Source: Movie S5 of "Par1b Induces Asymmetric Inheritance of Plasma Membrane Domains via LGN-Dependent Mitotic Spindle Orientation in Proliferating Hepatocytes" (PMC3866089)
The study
The authors ask how hepatocytes orient the mitotic spindle and cell division relative to their apical-basal polarity axis, and what the polarity protein Par1b and the spindle-orienting protein LGN do in this. They use rat and mouse liver tissue and cultured HepG2, WIF-B9 and MDCK cells.

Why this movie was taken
It is part of the basic description of division in polarized, otherwise unperturbed human hepatic HepG2 cells. The cells stably express ABCB1-eGFP (green), a tagged apical protein that marks the apical plasma membrane domains and lumens formed between neighbouring cells. There is no separate DNA or spindle marker. Single panel, live spinning-disk confocal imaging of cells grown for about 2 days on glass. The caption gives 7 min per frame, played at 30 fps. The printed clock runs from 00:30 to 15:47; it appears to be hours:minutes, which fits the frame interval. Individual time points seem to be repeated in the file. Scale bar 5 µm.

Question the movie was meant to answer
Where is the apical marker before, during and after a polarized HepG2 cell divides, and what is the polarity of the daughter cells over the following hours?

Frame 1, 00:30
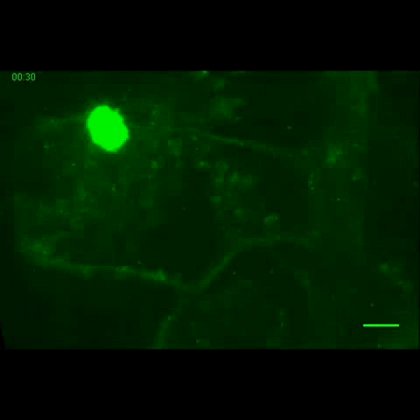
HepG2 cells are human hepatoma cells that keep a hepatocyte form of polarity: neighbours build a shared apical lumen, equivalent to a bile canaliculus, within their lateral contact, rather than each facing one common free surface. Tight junctions are known to seal this domain, and transporters such as ABCB1 (P-glycoprotein) are delivered to and retained in it, where they pump substrates into the lumen. This layout poses a problem at mitosis. The dividing cell must round up and split while its apical domain stays anchored to a neighbour, and the spindle's orientation relative to that domain helps decide whether one daughter or both inherit it. The movie follows that inheritance; without a DNA or spindle marker, division must be inferred from membranes, cell shape and the outline of the unlabelled nucleus.

At this point the cells are polarized. ABCB1-eGFP is concentrated in one compact lumen about 6 µm across, lying along a faintly marked cell contact, while the other borders carry only a trace. A limb leaving the far side of the cell beneath the lumen could be a three-cell junction or a membrane protrusion. Scattered dim puncta are probably ABCB1 in endosomes or other carriers. The lumen's signal is saturated, so its walls and interior cannot be separated. No rounding or furrow is evident, and a dark, puncta-free centre, probably an intact nucleus, also points to interphase.

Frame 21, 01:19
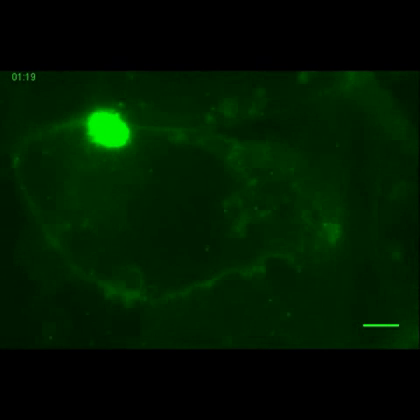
The cell beneath the lumen is changing shape while its apical domain stays in place, more like ordinary interphase reshaping than mitotic rounding. Its angular lower edge becomes a smooth bulge, and from 01:05 to 01:19 a faint ABCB1-marked border comes into view around most of it, from one side of the lumen around the cell's near end and along the opposite edge. Cortical tension with loosening adhesion could drive this, but the cell is still strongly elongated, has no furrow, and keeps a dark, puncta-free centre that is probably an intact nucleus. Migration or a focal shift could bring the border into view just as well.

The lumen remains attached to the neighbour contact and keeps its size, about 6 by 5 µm, so ABCB1 has not visibly dispersed. Puncta thin out on the lumen side of the cell but persist at the far end.

The limb on the lower border does not last: forked projections replace it, then shrink to a small loop and a thickened patch. It was therefore probably a membrane fold or protrusion rather than a junction.

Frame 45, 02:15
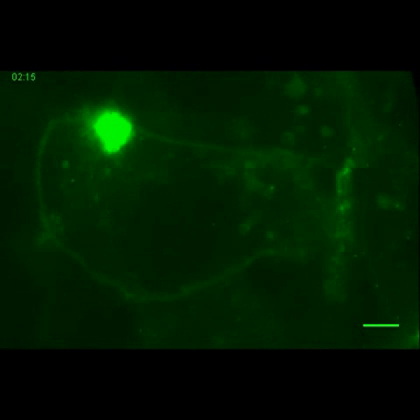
The cell is reshaping asymmetrically around a fixed apical domain. Its near end pulls in about 3 µm toward the lumen, while at the far end a straight ABCB1-marked band emerges from about 01:47 and becomes brighter and beaded by 02:15. A fainter continuation of the band runs past the cell's corner between its neighbours, so it is probably a lateral contact seen at a tilt, brought into view by local spreading or a focal shift. Retraction at one end with possible spreading at the other looks more like an adherent interphase cell moving than uniform cortical contraction, and no furrow is visible.

The lumen stays on the same contact, with a slightly more irregular outline. Small puncta reappear beneath it, so their earlier thinning was not lasting; they may be subapical carriers, but their direction of traffic cannot be read at 7-minute intervals.

The thickened patch on the lower border resolves into a ring about 2 µm across, then disappears by 02:15. It was perhaps a bleb, fold or vacuole rather than a stable second lumen.

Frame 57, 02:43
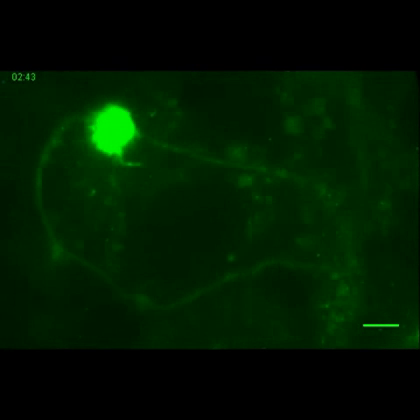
The apical domain stays anchored to its contact but now sends a thin ABCB1-rich extension into the cell beneath. Puncta gather just under the lumen from 02:22 and brighten through 02:36. By 02:43 a process about 3 µm long, bent sideways at its tip, is continuous with the lumen. It could be a membrane tubule pulled from the apical surface, carriers fusing with it, or a narrow luminal branch; one time point cannot separate these or give a direction of traffic. The lumen also widens by almost 1 µm, much of it in the last 7 minutes, perhaps from fluid secretion or added membrane, although saturation and focus could contribute.

At the far end, the beaded band broadens into a wedge, then fades to scattered puncta over a faint line that persists at the same place. A lateral contact tilting or drifting through focus fits this better than an edge that has gone, though local ruffling could add to it. Meanwhile the neighbour-side border swings inward by about 3 µm there. The cell remains elongated without a furrow, and its dark, puncta-free centre is probably the nucleus, consistent with interphase.

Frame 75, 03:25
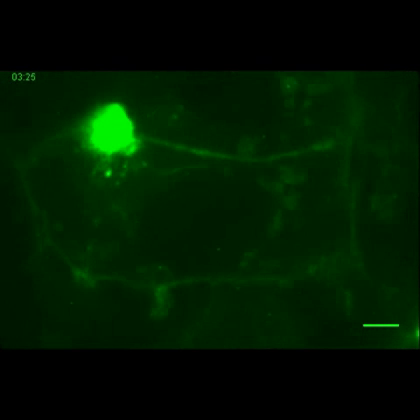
The cell is building up ABCB1-carrying membrane just beneath its apical domain. The thin extension straightens, with a bright tip at 02:50, and shortens to a stub by 03:04, so it was a transient tubule or narrow infolding rather than a lasting luminal branch. From 03:11 small loops and puncta fill the 2–3 µm beneath the lumen, and they are still there at 03:25. They probably belong to a subapical endosomal compartment. In hepatocytes a related transporter, ABCB11, cycles through Rab11 endosomes, whereas newly made ABCB1 is reported to go straight to the canalicular membrane (PMC7924332), so retrieved ABCB1 is as likely as arriving cargo. The lumen meanwhile enlarges slightly, to about 7 by 6.5 µm.

The cell also becomes more polygonal: its lower border pulls in by about 3–4 µm and straightens, the near end gains corners, and the neighbour contact sharpens. That suggests tension along adhesive borders, not mitotic rounding. A short outward spur persists on the lower border, perhaps a fold or protrusion. The far-end border returns as a fine line, as expected of a contact moving back into focus.

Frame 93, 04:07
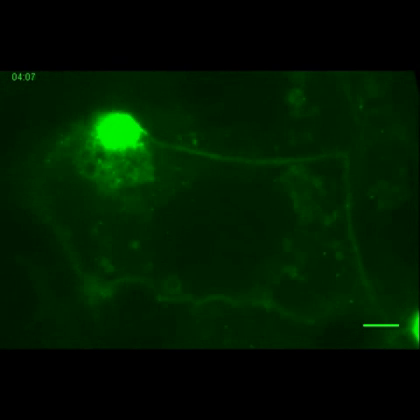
The ABCB1-carrying membrane beneath the lumen spreads from scattered loops and puncta into a continuous meshwork. It expands mainly between 03:46 and 04:00, and by 04:07 reaches nearly 6 µm into the cell and is about 10 µm wide, with dark gaps about 1 µm across. Meanwhile the lumen flattens: its depth into the cell falls from about 7 to 5 µm while its length along the contact holds at 6–6.5 µm. Apical membrane retrieved into vesicles or vacuoles could link these changes, but saturation prevents a test of whether ABCB1 leaves the lumen. The patch's straight, cornered side fits a membrane sheet seen face-on at least as well, so my earlier subapical-endosome reading is less secure.

The cell remains flat and joined to its neighbours: the lumen-bearing contact now meets the far-end contact at a sharp three-cell corner. The lower border becomes wavy as its spur disappears, and its far part bows outward by several micrometres, suggesting reduced tension or local spreading. There is still no rounding or furrow.

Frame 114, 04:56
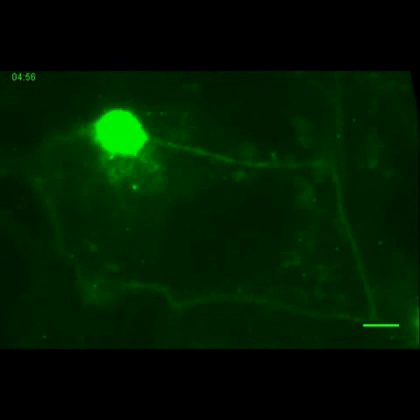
The apical lumen re-expands while the ABCB1-carrying meshwork beneath it is still in place; the meshwork thins only afterwards. From 04:21 to 04:28 the lumen bulges back into the cell, then rounds up to about 7.5 by 6 µm. Over the same time points the meshwork does not shrink and is, if anything, brightest around 04:35. Only from about 04:42 does it dim, and by 04:56 it has lost its near-end part and its straight cornered edge, leaving patchy loops and one bright punctum. The order argues against the meshwork simply emptying into the lumen; fluid filling would fit the expansion alone. A focal shift could contribute to either change, and saturation hides any transfer of ABCB1.

The cell remains flat and polygonal around its dark, probably nuclear, centre, so it is probably still in interphase. Its wavy lower border smooths, keeping one kink, and from 04:28 can be followed to a sharp corner with the far-end contact; greater tension along adhesive borders would fit, which makes the earlier loss of tension at best transient. Dim beads appear along the lumen-bearing contact around 04:28–04:35, perhaps ABCB1 carriers or clusters.

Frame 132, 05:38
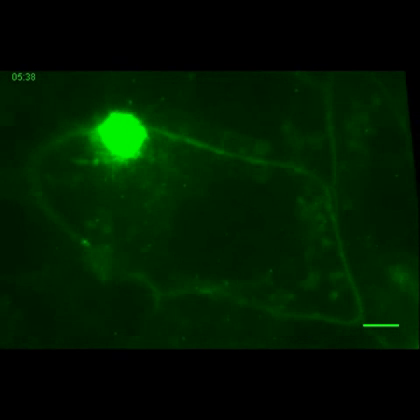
The cell is losing its sharp corners, so the balance between tension and adhesion along its borders is shifting. The near end is still pointed at 05:17, then becomes a smooth arc by 05:31–05:38. Both far-end corners also soften, with the lumen-bearing contact now curving into the far-end border and the lower corner drawn in by about 2 µm. This need not be mitotic rounding: the cell stays elongated, has no furrow, and keeps a sharply bounded dark centre that is probably an intact nucleus. The lower border keeps a sharp kink with a short spur, so local adhesion or a fold probably still holds it there.

The ABCB1-carrying meshwork largely clears beneath the lumen, leaving short strands and, by 05:38, a thin process about 3 µm long toward the near end. The lumen stays at roughly 7 by 6.5 µm, so this clearing is not matched by expansion, and membrane need not have gone back into the lumen; dispersal or a focal shift fits equally well. The apical domain remains on its original contact.

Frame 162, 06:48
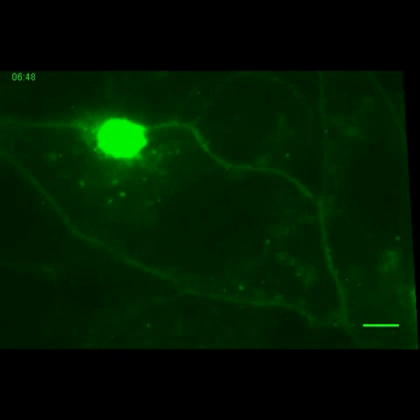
A third cell's border is coming into view against the contact beside the apical lumen. By 06:48 a faint ABCB1-marked arc about 17 µm wide appears on the neighbours' side, and the contact, still smooth at 06:34, kinks beside the lumen and sags into the lower cell beneath that arc. The kink sits about where one end of the arc approaches the contact, and the lumen lies beside the arc rather than inside it. The arc is therefore probably the edge of another cell farther along the contact, with tension at their meeting point bending it. Rounding of one neighbour or a fold cannot be excluded from a single time point. The lumen flattens slightly to about 7 by 5.5 µm and stays on its contact.

The lower cell spreads: from 05:59 its smooth near end is drawn out more than 4 µm, beyond the field, while its lower border straightens and loses its kink and spur. It keeps a dark, probably nuclear, centre, so it is probably in interphase. The membrane haze beneath the lumen briefly thickens around 05:59–06:06, then largely gives way to scattered ABCB1 puncta several micrometres deeper, perhaps endosomal carriers.

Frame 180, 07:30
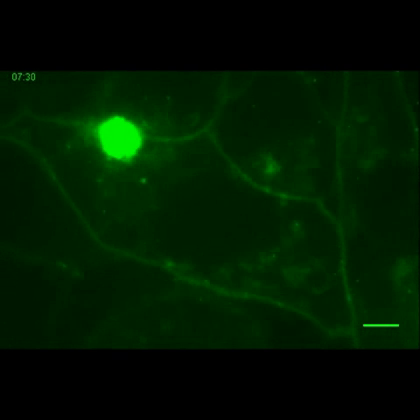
The contact beside the apical lumen has resolved into a junction of three cells. The faint border first shows as a broad haze, then sharpens into a line, probably as a tilted membrane turns upright or comes into focus. By 07:23–07:30 it meets the lumen-bearing contact in a Y about 10 µm from the lumen. The junction draws the contact up into a curve, suggesting tension along the new limb.

The third cell bulges 2–3 µm farther into the lower cell with a smooth convex front. Raised cortical tension or pressure is possible, but so is simple crowding.

The lower cell remains spread around a dark, probably nuclear, centre about 15 µm across. Its far edge shifts 2–3 µm outward and its near end narrows, while its lower border briefly frays, perhaps from overlapping membranes. Most subapical puncta clear as the lumen becomes rounder and slightly smaller, about 6 µm across; the apical domain stays on its contact.

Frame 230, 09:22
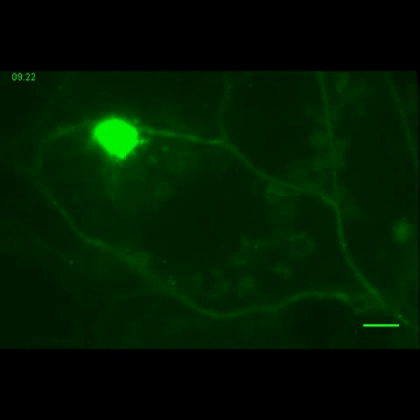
The cell beneath the lumen is withdrawing its drawn-out near end and becoming fuller. The tapered tip shortens to a small wedge by 08:26, then becomes a broad smooth arc by 09:08–09:22, at least 5 µm back from its former reach. Loss of adhesion there, with cortical tension, would explain this. The lower border bows outward by about 3 µm mid-cell but is indented near the far end, over a dark space that may be a weakly marked neighbour or a gap between cells. The cell is still roughly 40 µm long, with corners at its far end and no furrow. Its dark, puncta-free centre, about 13 µm across, keeps a clear edge, so the nucleus is probably intact and mitosis has not begun.

The third cell's convex front flattens and recedes about 2 µm, which weakens my suggestion of pressure from that side.

The apical domain stays on its contact, about 6 µm across but more angular. ABCB1 puncta come and go around it. Farther off, dim ring-like profiles of 2–3 µm, perhaps endosomes or vacuoles, collect beside the probable nucleus.

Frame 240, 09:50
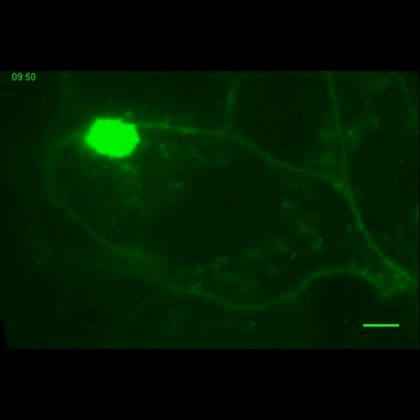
The cell beneath the lumen shows no clear progress toward mitosis. It stays elongated and joined to its neighbours, with no furrow, its dark and probably nuclear centre keeps its size, and its near end draws in by little more than 1 µm. Much of the apparent movement of its borders is a common rotation of the whole field, so it should not be read as remodelling.

The real shape change is at the far end. The shallow dent in the lower border deepens into a dome, squeezing the cell's far tip into a narrow, hazy corner. The dome encloses a space darker than the cell's own nucleus, so it could be a neighbour that makes little ABCB1-eGFP or a fluid-filled gap. Pushing from outside and retraction of the cell's edge both remain possible.

The apical domain loses its pointed inner tip and lengthens along its contact, to about 7.5 µm, perhaps through altered wall tension or luminal pressure. Short ABCB1-rich stubs beneath it at 09:43 give way to separate puncta by 09:50. Carriers could be budding or docking. Deeper ring-like haze also gives way to sharper puncta, either by compartment remodelling or a focal shift.

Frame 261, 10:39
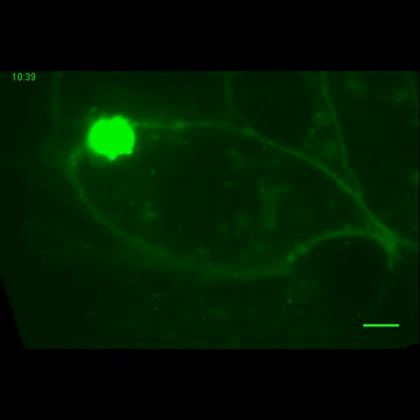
The cell beneath the lumen is probably entering mitosis: the outline of its nucleus breaks down as the whole cell compacts. Until 10:11 a dark zone about 14 µm across, free of puncta and sharply edged, fills its centre. It narrows to about 10 µm at 10:18 while puncta press in, and between 10:25 and 10:32 its edge blurs and bright puncta enter it, so by 10:39 cytoplasm and centre differ much less. Nuclear envelope breakdown would do this, mixing organelle-bearing cytoplasm with nuclear contents, although no DNA or envelope marker confirms it.

Shape follows the same timing. Change is modest until 10:18, then by 10:39 the near end has drawn in about 3 µm and the lower border has risen 4–5 µm. The far-end contact shortens from over 15 µm to about 7 µm or less, so the polygonal far side becomes a taper. Field rotation cannot explain this, since opposite borders converge. Cortical tension with loosening adhesion fits, as in mitotic rounding, but the cell remains over 40 µm long and has no furrow. The dome beneath its far end becomes shallower as the lower border withdraws.

The apical domain keeps its place between the cells at about 6.5 µm and gains small bumps. Most puncta beneath it disappear by 10:39, with no visible spread of ABCB1 along lateral membranes.

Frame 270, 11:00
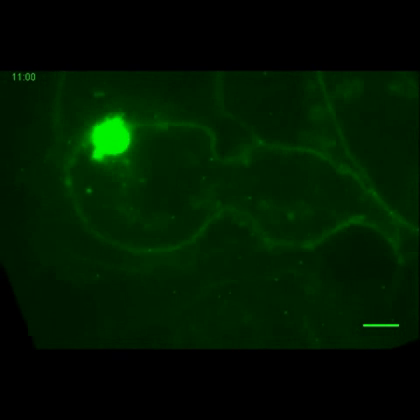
The cell beneath the lumen is dividing. One border begins to dip at mid-cell by 10:53, then both pinch in by 11:00, narrowing the waist from roughly 16 to 6–7 µm. This speed fits a contractile actomyosin ring, which in animal cells is positioned by the anaphase spindle. The spindle, unseen here, therefore probably lies along the cell's long axis, roughly parallel to the lumen-bearing contact. The dark nuclear zone has almost merged with the cytoplasm by 10:53, so the furrow follows its first blurring by about 20–30 minutes, a plausible time from nuclear envelope breakdown to anaphase.

The furrow cuts well to the far side of the apical domain, so the forming near-end daughter keeps the whole lumen and the other has none visible. Its neighbour contact holds while the lumen shrinks to between 5 and 6 µm and gains a small ABCB1-rich knob. ABCB1 is not noticeably enriched in the furrow, so no new apical domain is evident between the daughters.

The earlier compaction was thus probably mitotic rounding, and it was only partial.

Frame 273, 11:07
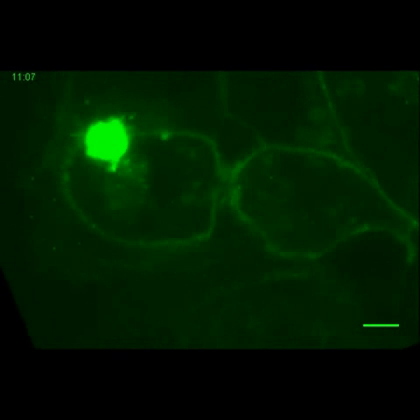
The furrow has almost finished closing: within one 7-minute step the 6–7 µm waist narrows to a hazy link no more than about 2 µm wide, so the daughters now have largely separate, facing membranes. Whether they have separated fully cannot be told here. In animal cells a thin midbody bridge usually persists after ingression, and it could lie within this haze. The membranes diverge on either side of the link, leaving clefts where neighbours or medium could enter.

Inheritance of the apical domain is now clearly unequal. The near-end daughter keeps the whole lumen, still on its old neighbour contact and slightly wider at about 6 µm; the far daughter has none visible. ABCB1 is a little brighter where the daughters face each other, but overlapping or folded membranes could explain that, so it is not yet a new lumen.

Beneath the lumen, a short ABCB1-rich stalk and a haze with puncta appear, perhaps endosomal traffic resuming as the cell exits mitosis, or a focal shift.

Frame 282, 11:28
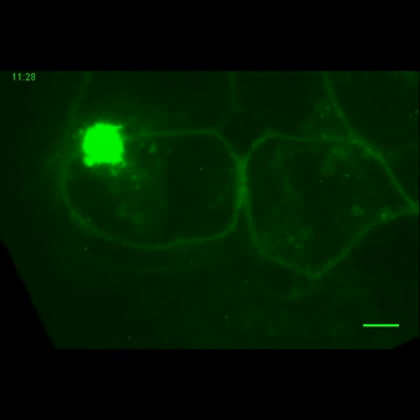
The daughters are pressing their new membranes together, turning the cleavage site into a cell-cell contact. They meet at little more than a point at 11:14, then share a border about 7 µm long by 11:28, with the clefts shrinking on both sides. Cadherin adhesion probably zips them together, as in other epithelia. ABCB1 is slightly brighter along the join, but two apposed membranes would explain that, so there is still no sign of a lumen. A midbody could be hidden there.

The near-end daughter is probably rebuilding its nucleus: by 11:28 a dark, puncta-free zone about 6 µm wide has become distinct in it, on the side facing the join. This fits mitotic exit, although no DNA marker confirms it.

The far daughter is re-spreading: its lower corner moves out about 3 µm and the dent beside it straightens, while its far tip stays anchored, as expected if cortical tension relaxes. Its cytoplasm gains ABCB1 puncta, probably endosomes that could later supply an apical domain, although focus may contribute.

The near-end daughter still holds the only visible lumen, close to 6 µm across. The stalk beneath it resolves into a separate punctum by 11:14, then is lost among small bumps and puncta, consistent with continuing traffic at the apical surface.

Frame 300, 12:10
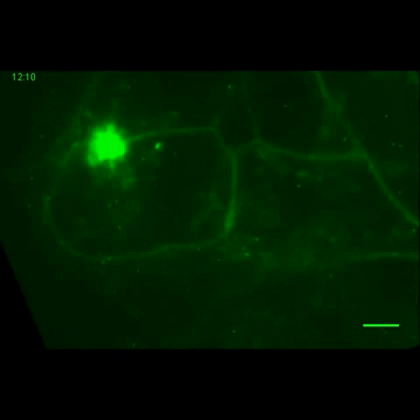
The daughters are completing their new shared contact and flattening out as mitotic tension relaxes. Their join lengthens from about 7 to 12 µm and straightens into one line, closing the lower cleft; the small gap on the other side persists. Adhesive zipping plus re-spreading probably drives this. The near-end daughter extends its free end by roughly 2–3 µm. The far daughter spreads more, losing its lower corner as that border blurs beside the join, while its far tip opens into a broad edge leaving the field.

From 11:42 the lower part of the join brightens, peaks around 11:56 and is already fainter by 12:03–12:10, while ABCB1 puncta and haze collect nearby in both daughters. This could be early apical delivery, which in MDCK cells is targeted to the midbody region (PMC4976216), but tilted or overlapping membranes remain possible; no lumen is visible.

The inherited lumen stays with the near-end daughter and shrinks to about 5 µm, losing nearly a third of its area. Fluid loss or contraction could explain that; canaliculi of HepaRG and primary hepatocytes contract spontaneously through myosin (PMC4867683), though no such force is measured here. Puncta come and go beneath it, and one beside the old contact brightens by 12:10, consistent with continuing endosomal traffic.

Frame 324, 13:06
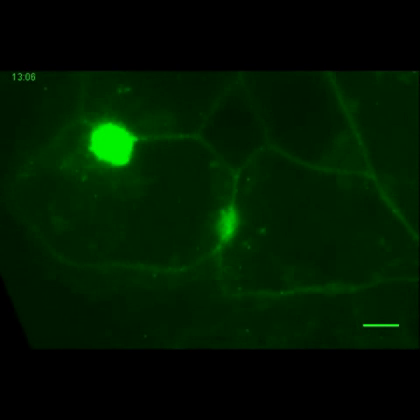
The daughters are building a new apical domain on their shared membrane about two hours after the furrow formed. The earlier brightening of the join fades by 12:17–12:31, so it did not simply grow into this domain. ABCB1 concentrates afresh in the lower part of the join at 12:38 and forms a bead by 12:45–12:59. It then jumps, roughly doubling in signal in one 7-minute step, to a patch about 3 by 5 µm that bulges into both cells by 13:06. This localized widening makes mere tilted or overlapping membranes less likely. Apical carriers probably fuse there, as at the midbody-marked site in MDCK cells (PMC4976216); in rat hepatic Can 10 cells the polarity protein Par3 also reaches the midbody before abscission (PMC8637150). Here no midbody is visible and an open lumen is not resolved. The far daughter, which had no visible lumen, thus gains apical membrane, while the near-end daughter has two domains.

The inherited lumen grows back to about 6 µm and smooths, so the new patch is not visibly built at its expense. A 2 µm ABCB1-rich ring, perhaps a vacuole, appears beside it around 12:38 and fades.

Both daughters keep spreading. The small gap between them widens into a membrane-bounded wedge that is darker than either daughter, so it may be a fluid-filled space or a neighbour that makes little ABCB1-eGFP.

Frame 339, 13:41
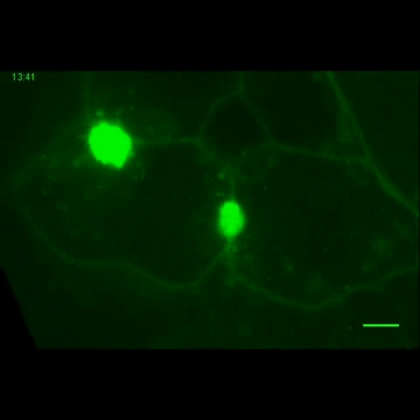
The daughters are enlarging and consolidating the new apical domain on their shared membrane. ABCB1 fills in steadily: the ragged patch becomes a compact, speckled body by 13:13–13:20, then a smooth, saturated oval about 3.5 by 5 µm by 13:41. Its marked area grows by about two-thirds and its total signal doubles, so apical carriers are probably still delivering ABCB1, which is then retained there; saturation from about 13:20 hides any further gain in brightness. The rounding, with similar bulges into both cells, suggests a pressurized lumen sealed by tight junctions, although no open space is resolved.

Puncta collect along the upper join by 13:41 and around the inherited lumen from 13:20. That lumen stays about 6 µm across, so it is not visibly consumed, but saturation could hide some ABCB1 moving between domains.

Both lower borders bow outward while the far daughter's corner draws up about 2–3 µm, leaving a notch beneath the join. Tension along the join, with spreading on either side, would explain this. The lower edges of the dark wedge between the daughters blur, perhaps as membranes tilt or overlap.

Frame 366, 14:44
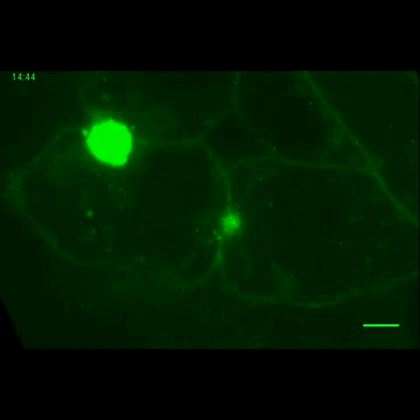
The new apical domain between the daughters is shrinking and losing ABCB1 signal, in steps rather than smoothly, so my consolidation reading was premature. The saturated oval, about 3.5 by 5 µm and little changed at 13:48, is clearly smaller by 14:02. It holds or recovers slightly until 14:16, drops at 14:23, partly recovers by 14:37 and drops again, ending as a speckled patch about 3 µm across with less than half its peak signal. From 14:23 puncta cluster on its near-end-daughter side, consistent with endocytosis of apical membrane, though they could equally be arriving carriers. A young lumen could also have leaked or contracted. A focal shift of the whole field is not well supported, because the contrast of the surrounding contacts does not rise and fall with the domain; a local tilt or vertical shift of the domain itself remains possible.

The inherited lumen rounds slightly and stays just over 6 µm across, gaining puncta on its outer side. Transfer of ABCB1 to it is possible, but saturation hides any gain.

The daughters stay adherent: their upper join becomes a smooth curve continuous with the near-end daughter's border against the dark wedge, and the notch below persists. The far daughter still has apical membrane, but much less in view.

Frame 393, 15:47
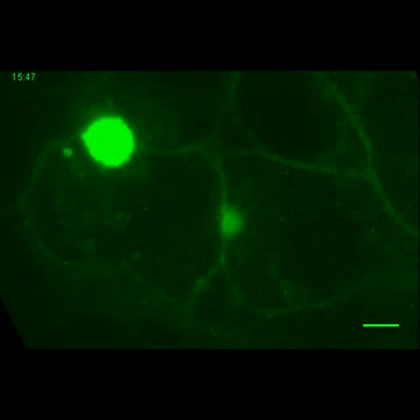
The new apical domain between the daughters persists, but its ABCB1 signal fluctuates. The speckled patch brightens into a compact, saturated body by 14:58–15:05, dims again from 15:12, is faintest around 15:26 and ends as a smoother, fainter oval about 3 by 4.5 µm. My earlier shrinking reading therefore looks like one phase of a fluctuation rather than steady loss. A brief spike at 14:51, then puncta on its near-end-daughter side, fit apical carriers coming and going, though local movement of the domain through focus could produce the same swings.

The inherited lumen widens from just over 6 to about 7 µm and draws to a point along its old contact, perhaps from fluid or membrane addition. A small ABCB1 punctum already present in that daughter is followed by a much brighter compartment near its free end at 14:58. A similar bright body stays almost still from 15:12 to 15:33, and one lies beside the lumen at 15:47; the jumps between these positions prevent tracking them as one.

The notch beneath the join deepens to about 6 µm, while the near-end daughter's free end rounds. Nearly five hours after furrowing, the daughters remain polarized and unequal: the near-end daughter borders two apical domains, the far daughter only the shared one in view.

